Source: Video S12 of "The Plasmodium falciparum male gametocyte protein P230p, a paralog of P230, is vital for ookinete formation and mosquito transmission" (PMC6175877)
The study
The authors disrupt the gene for P230p, a 6-cysteine family protein expressed in male gametocytes, in the human parasite Plasmodium falciparum, and examine gametocytes, gametes and mosquito stages. For comparison they study the rodent parasite Plasmodium berghei, including a mutant lacking both P230p and its paralog P230.

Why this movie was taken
It belongs to the set (Videos S7-12) cited for the P. berghei double mutant. The caption is only the video number, so it is unsure whether this clip shows the double mutant or a control. Tail blood from infected mice was diluted in activation medium and live male gametocytes were viewed in a Bürker counting chamber about 12-20 min after activation. Light microscopy, no fluorescent marker; single panel. The bright straight lines are presumably the chamber grid. No clock or scale bar is visible; frame interval not given. An exflagellation centre means one or more exflagellating males attached to a number of red blood cells.

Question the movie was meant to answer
How do activated male gametocytes and the surrounding red blood cells behave, and do they interact?

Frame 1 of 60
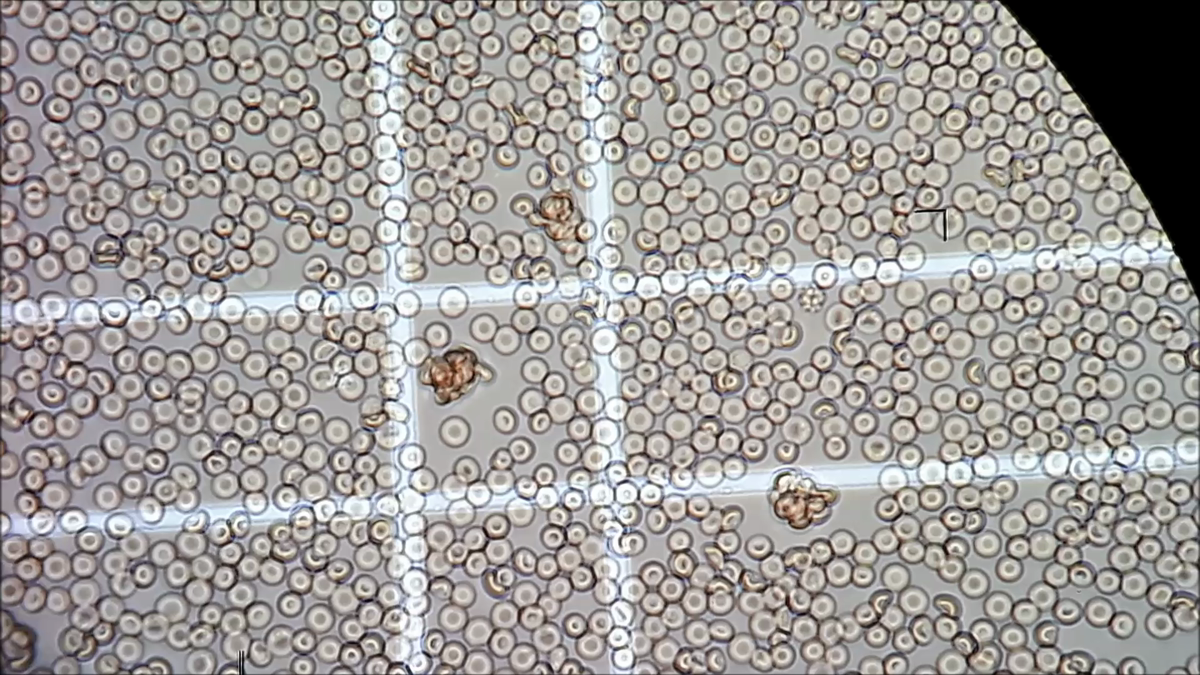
This is diluted mouse blood in which *P. berghei* male gametocytes were activated some 12-20 minutes earlier. Normally, the temperature drop, raised pH and xanthurenic acid that signal arrival in a mosquito drive the male through three rapid rounds of DNA replication. It leaves its host red cell and releases up to eight motile, flagellum-like gametes, a process called exflagellation. In wild-type parasites, emerging gametes also stick to neighbouring red cells and pull them into exflagellation centres. P230 and its paralog P230p are 6-cysteine proteins of gametocytes and gametes. In *P. falciparum*, loss of P230 impairs red-cell binding, but *P. berghei* males lacking P230 alone form centres about as often as wild type, and loss of P230p alone does not affect attachment (PMC2851734). The open question is therefore whether *P. berghei* males lacking both still gather red cells, although this clip could be mutant or control.

Most red cells lie as a loose, settled monolayer of separate discs, touching only through crowding. Against that background, three clumps of red cells stand out, two of them compact and the upper one looser and drawn out. Each borders a patch depleted of neighbours, as expected if its cells had been drawn inward. These are probably exflagellation centres already formed. No gamete can be resolved at this magnification, and passive agglutination could look similar in a still; active tugging or jostling within the clumps would argue for live males inside.

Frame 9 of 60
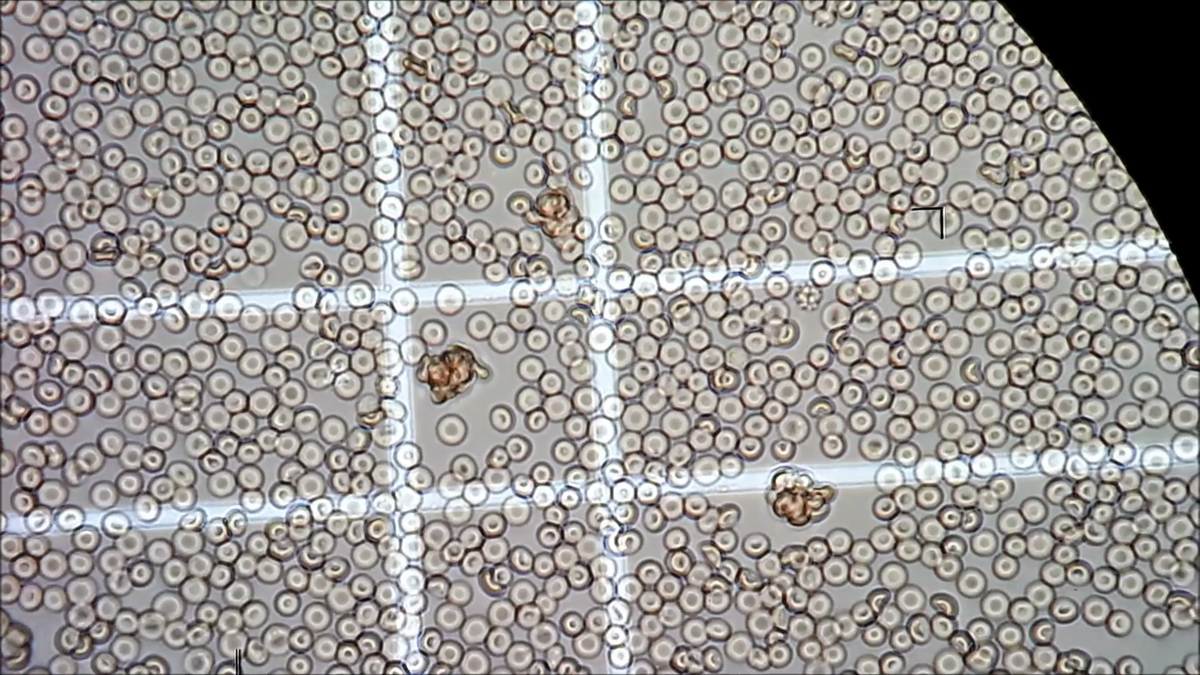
The three clumps hold together and gain no obvious new red cells over this interval, but their members appear to be repositioned. In the central clump, the cells along the side facing the cleared patch change tilt and outline. The clump beside the lower grid line also shifts its lobes slightly. Single red cells nearby keep their spacing and shape, and the small displacement they share with the grid is movement of the view, so flow is unlikely to explain the changes within the clumps.

This modestly favours live males inside, with beating axonemes tugging on attached red cells, over passive agglutination. The gametes themselves remain unresolved, so that force is inferred. If these are exflagellation centres, adhesion is strong enough to hold the red cells against the pulling. The cleared patch stays open without any neighbour visibly being drawn across it, suggesting that most gathering happened before filming began.

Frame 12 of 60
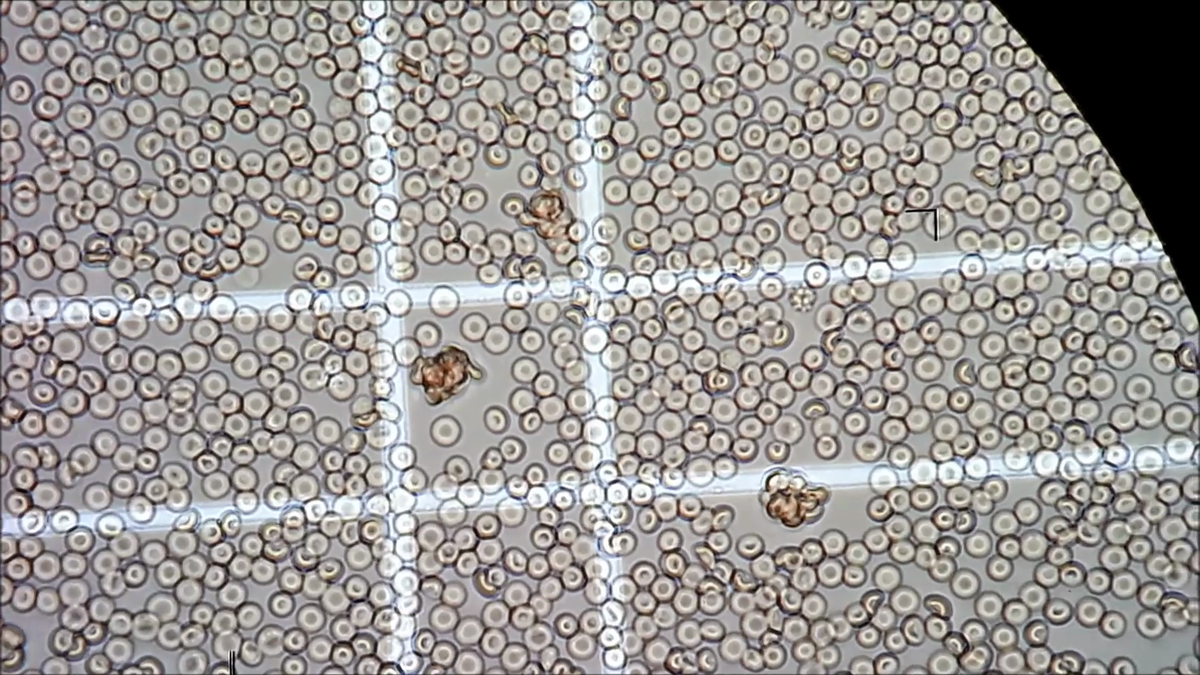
The clumped red cells stay bound together, and little else changes over this short interval. All three clumps keep their approximate size and gain or lose no clear member. In the central clump, the cells along the edge facing the cleared patch again alter their outline slightly, while the lone red cell just below it only shares the drift of the grid. That is compatible with a live male still tugging from inside, but the change is too small to strengthen the case for beating.

The surrounding monolayer is a useful internal control. Its red cells keep the same neighbours, and none is visibly drawn toward a clump or knocked aside by a swimming gamete. Adhesion therefore seems confined to the existing clumps, probably because any gametes present are tethered there and reach only the cells they already hold. Whether these males carry or lack P230 and P230p cannot be judged from this stretch.

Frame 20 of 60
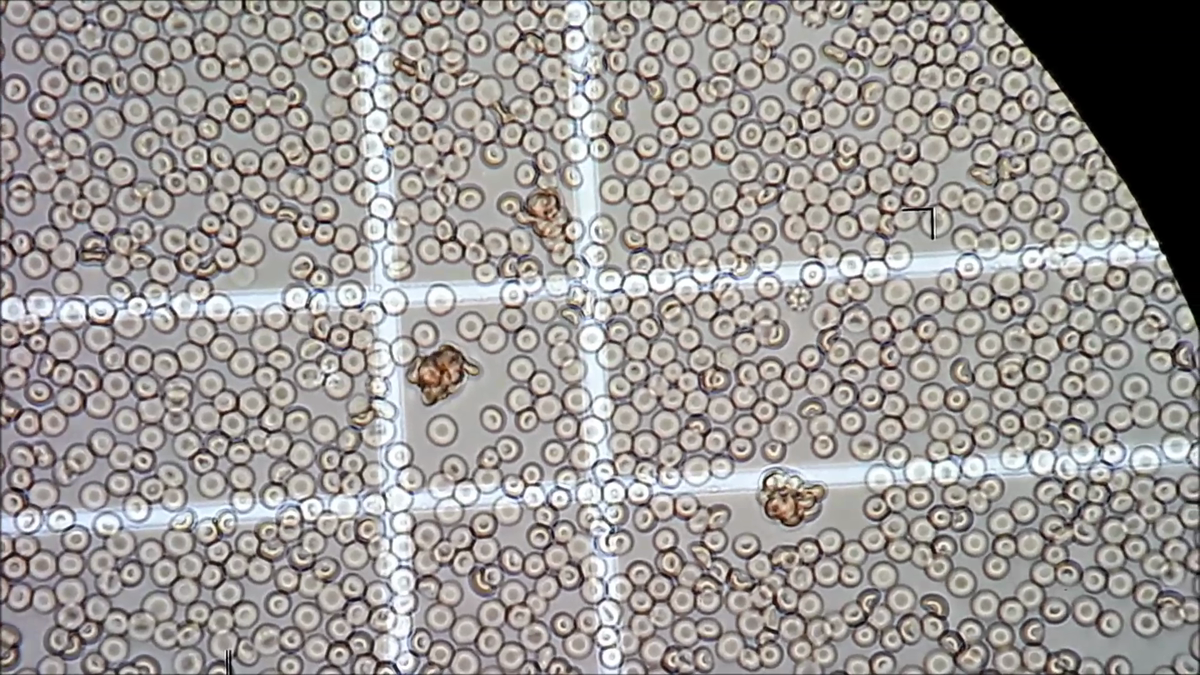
The red cells in the central clump keep being shifted against one another while staying bound. The overlapping cells in its core change arrangement, and the elongated red cell projecting into the cleared patch swings its free end round without coming loose. The clump by the lower grid line changes about as much: its core and outer cells slide by about one-twentieth of a red-cell diameter against the pale cells lying over the grid line. The upper clump changes no more than patches of plain monolayer do. Isolated red cells close by keep their form and spacing apart from the shared drift, so the movement seems to arise within the two larger clumps.

This strengthens the case for live exflagellating males over inert agglutination. Beating gametes bound to several red cells would probably tug and bend them in this way, although no gamete is resolved and the unknown frame interval rules out a beat rate. A steady one-way swing could also be a flexible bound cell slowly righting itself. The clumps recruit no clear new members, so the movie still shows contacts being maintained rather than formed, and it does not reveal the parasite's genotype.

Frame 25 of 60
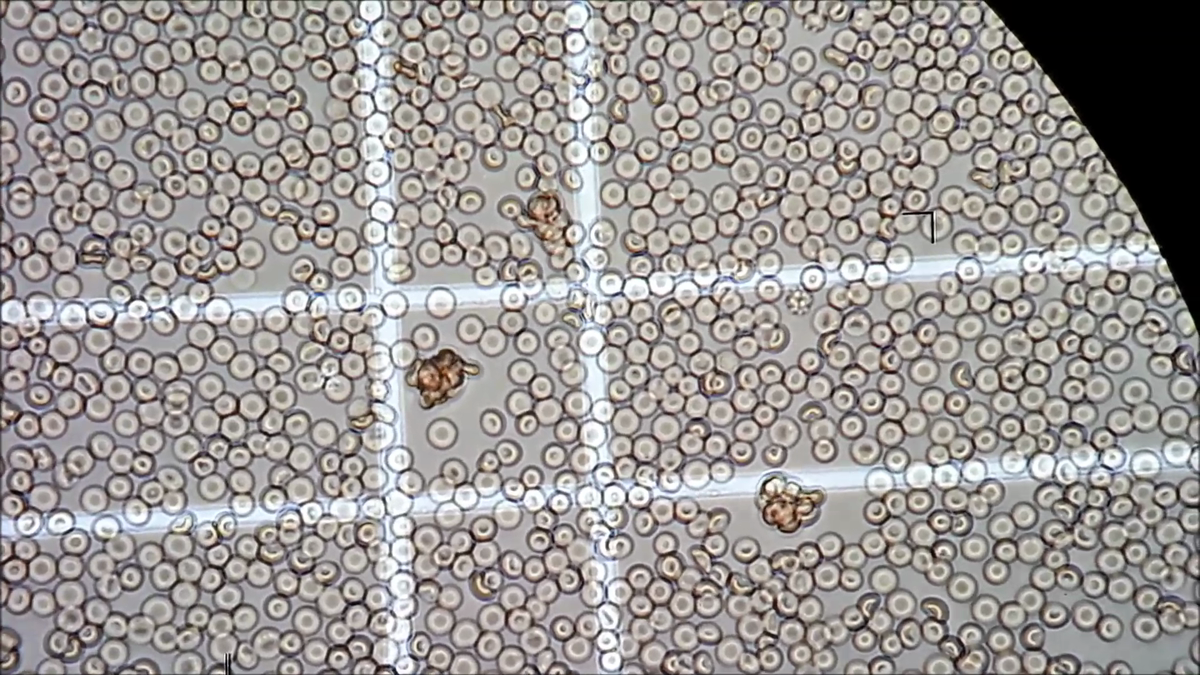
The red cells in the central clump go on being worked against one another without any coming loose. The elongated cell projecting into the cleared patch keeps swinging the same way, now by about a tenth of a red-cell diameter at its free end, while its base stays attached. The clump beside the lower grid line moves at least as much as the central one: most of its cells shift together by under a tenth of a cell diameter, partly undoing their earlier sliding, while the pale cell at its upper corner moves less. The upper clump barely changes.

Activity in more than one clump, at different strengths, would fit separate males beating independently, since a shared disturbance should also jostle the single red cells. Those keep their neighbours and shapes, moving only with the grid. Probably each clump's tethered gametes pull on flexible red cell membranes, which bend rather than release. These shifts are small, however, and no gamete is visible. No red cell clearly joins or leaves, so the evidence still concerns maintained adhesion, not recruitment.

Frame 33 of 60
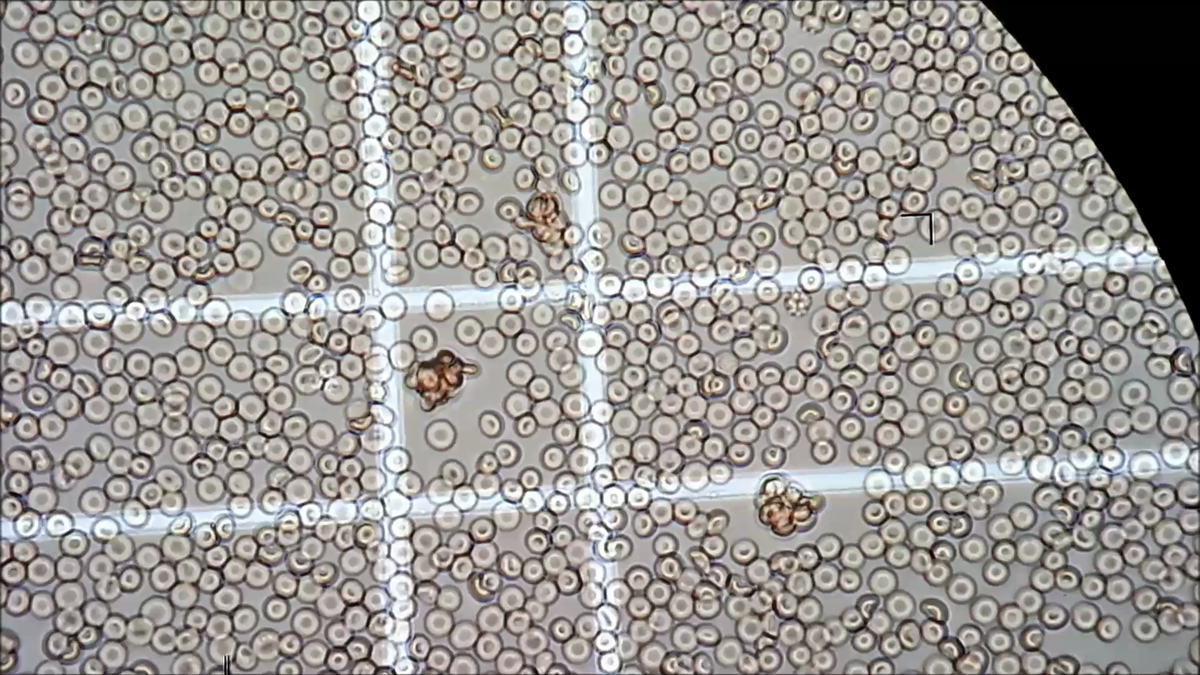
The clump beside the lower grid line makes the sharpest local move so far. Early in this interval, within two frames, the red cells on the side away from the central clump drop together by about a tenth of a red-cell diameter and its core slides less. The cells then stay in the new arrangement. Single red cells around the clump do not share the jump, so neither drift nor flow explains it. A pull from a gamete bound inside is the likeliest cause, though a strained contact between red cells suddenly slipping could look the same.

In the central clump the elongated cell's swing slows and levels off, still anchored at its base, while a rounded cell on the side facing the upper clump becomes more distinct. The upper clump changes no more than plain monolayer, so activity differs between clumps.

The contacts survive all this. No clump visibly sheds or gains a member, and the monolayer keeps its arrangement with no sign of a free gamete pushing through it. If males are active inside, their gametes are probably still tethered to the same red cells. Adhesion alone cannot reveal whether P230 and P230p are present.

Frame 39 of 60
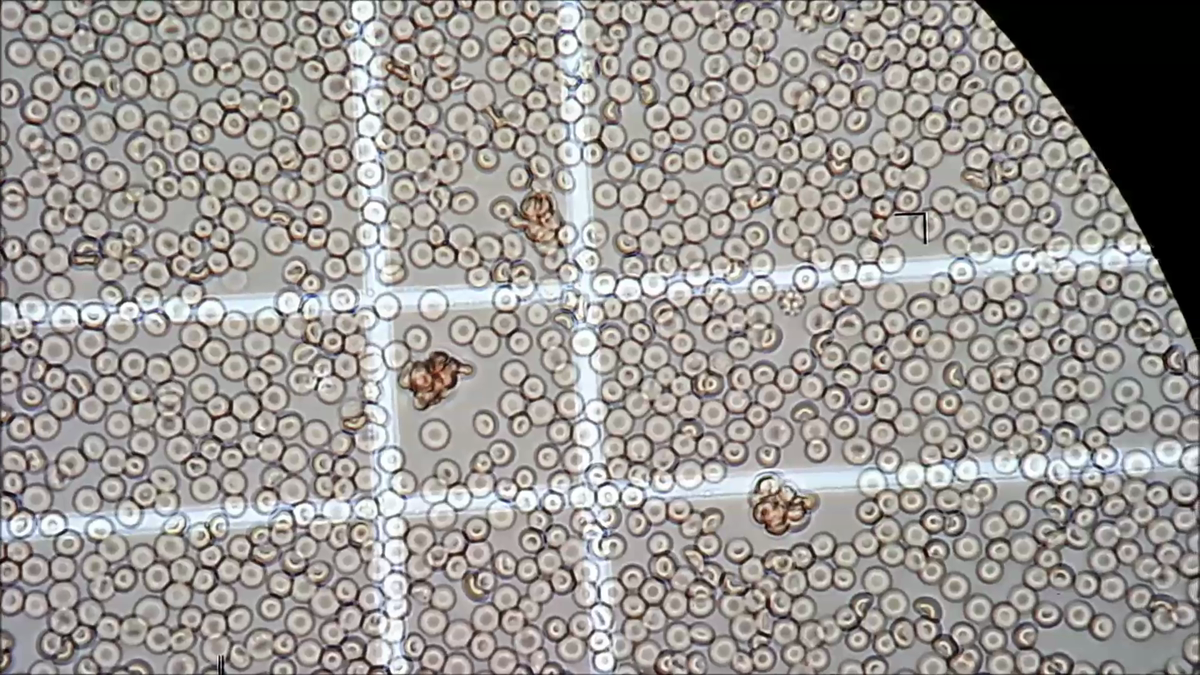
The central clump carries on rearranging while the lower one falls quiet. In the central clump the rounded cell on the side facing the upper clump flattens against its neighbours, and the core cells beneath it overlap differently. The projecting cell has stopped swinging and stays attached, pointing much as before. The clump by the lower grid line holds the arrangement it took after its sudden shift, without springing back, and the upper clump changes no more than plain monolayer.

Activity that passes from one clump to another is easier to explain by separate sources inside each clump than by bulk flow, since red cells in the distant monolayer keep their neighbours and tilts apart from the shared drift. The lower clump's failure to return means its jump was not one stroke of a visible beat. It may have been a gamete taking a new hold, or red cells slipping into a more stable packing. The gametes are still unresolved. No red cell clearly joins or leaves, so this interval again shows adhesion being held rather than built, and says nothing about genotype.

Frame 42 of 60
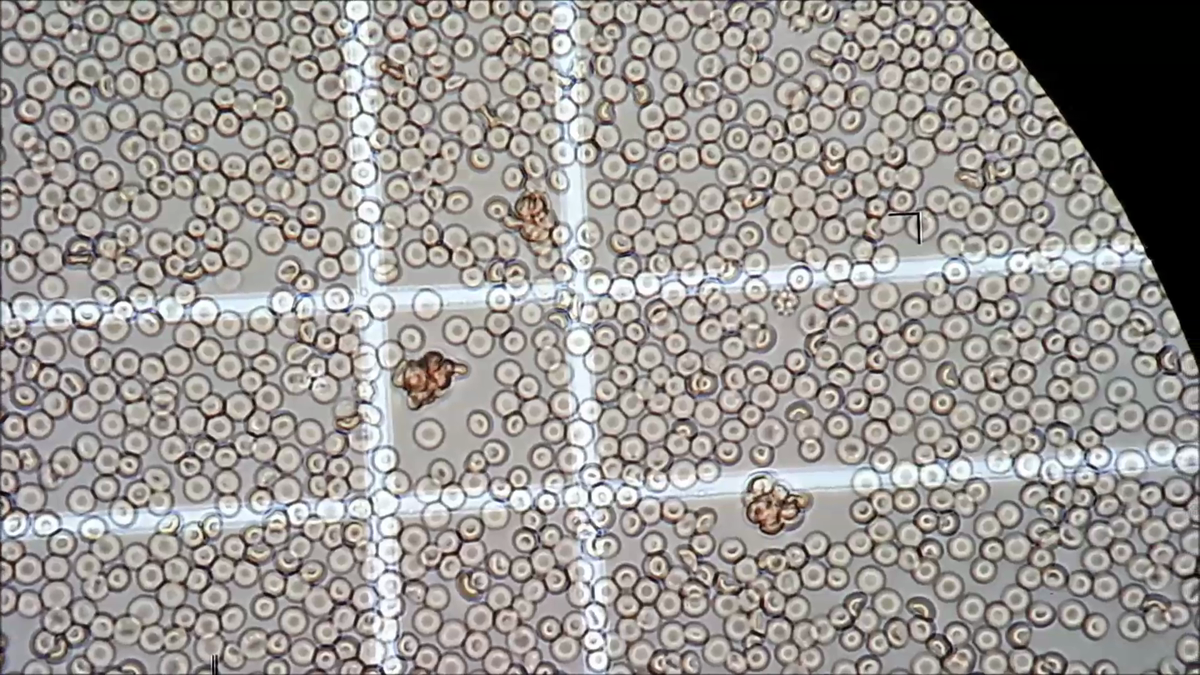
The red cells in all three clumps stay bound, and over this short interval only the central clump clearly rearranges. Its core cells overlap a little differently, while the projecting cell remains attached and keeps its direction. The clump beside the lower grid line holds its arrangement to within the small apparent changes seen elsewhere in the field, with its outer cell in place, and the upper clump keeps nearly the same form.

Single red cells, including those farthest from the clumps, keep their neighbours, tilts and dimples as the whole view drifts, so nothing is pushing through the monolayer or drawing cells from it. The continued change in the central clump, beyond anything in plain monolayer, remains compatible with tethered gametes flexing their attached cells, but a tenser or slowly settling aggregate is not excluded. No cell clearly joins or leaves, so this stretch again shows contacts being held, and the genotype stays open.

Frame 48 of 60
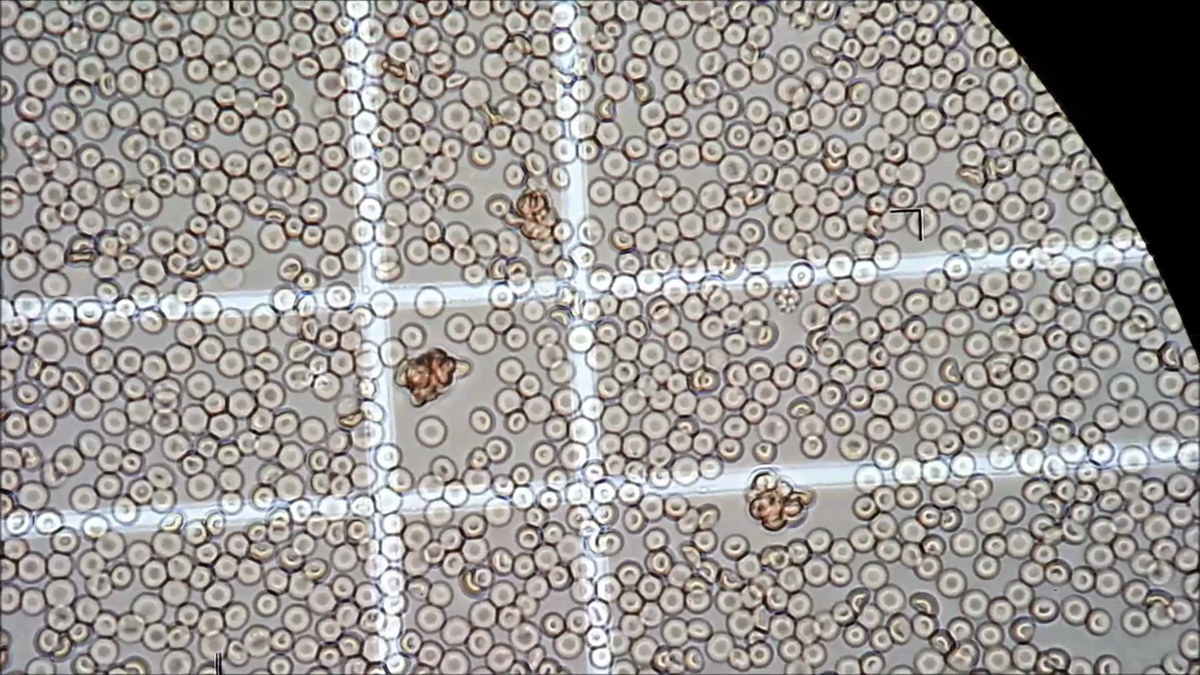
The central clump rearranges in a short burst. Over the first few frames of this interval, cells on its side facing the upper clump shift and lose their rounded outline, faster than they moved before. The projecting cell then begins to broaden: the thin, edge-on profile it has kept opens into a wider, paler lobe while its base stays attached. It is probably a disc beginning to roll face-on about its point of attachment, not one stretching or being reeled in. The clump beside the lower grid line and the upper clump change no more than plain monolayer.

A burst confined to one clump, while single red cells keep their neighbours and tilts, fits a local pull by tethered gametes better than flow or a focus change, which should affect the whole field. The rolling cell is weaker evidence, since a disc held at one edge could turn passively. No red cell clearly joins or leaves, so adhesion still holds without visible recruitment. The gametes stay unresolved and the genotype open.

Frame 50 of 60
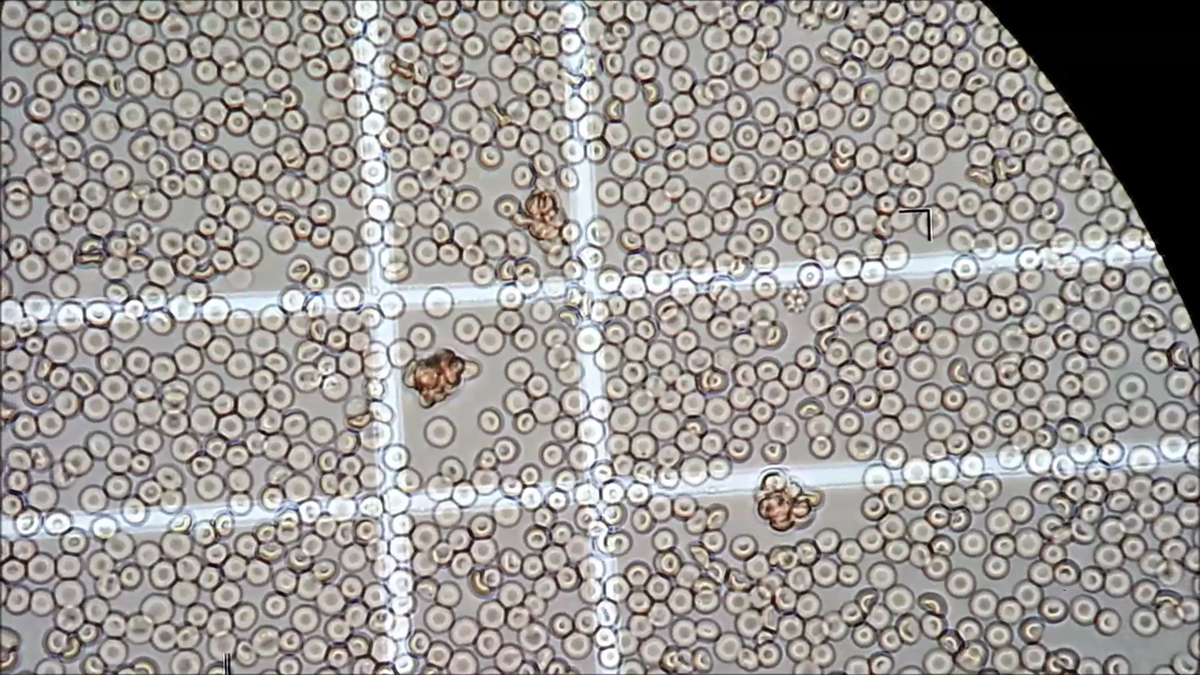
The clumped red cells remain bound through this short interval, and small shifts now occur in both larger clumps. In the clump beside the lower grid line, the cells on the side away from the central clump slip, mostly in a single frame, by only a few hundredths of a red-cell diameter in the direction of their earlier sudden drop. In the central clump the projecting cell keeps broadening as it turns its face up, without changing direction much. The upper clump barely changes. Tethered gametes could be flexing these cells, and the lower clump's slip is not shared by single cells beside it, but moves this small add little to the case for beating.

The monolayer far from the clumps moves only as a block with the grid. Its red cells keep their neighbours and tilts, with no sign of a free gamete pushing between them. No cell clearly joins or leaves a clump, so the contacts persist without visible recruitment, and neither the gametes nor the parasite's genotype can be read from this stretch.

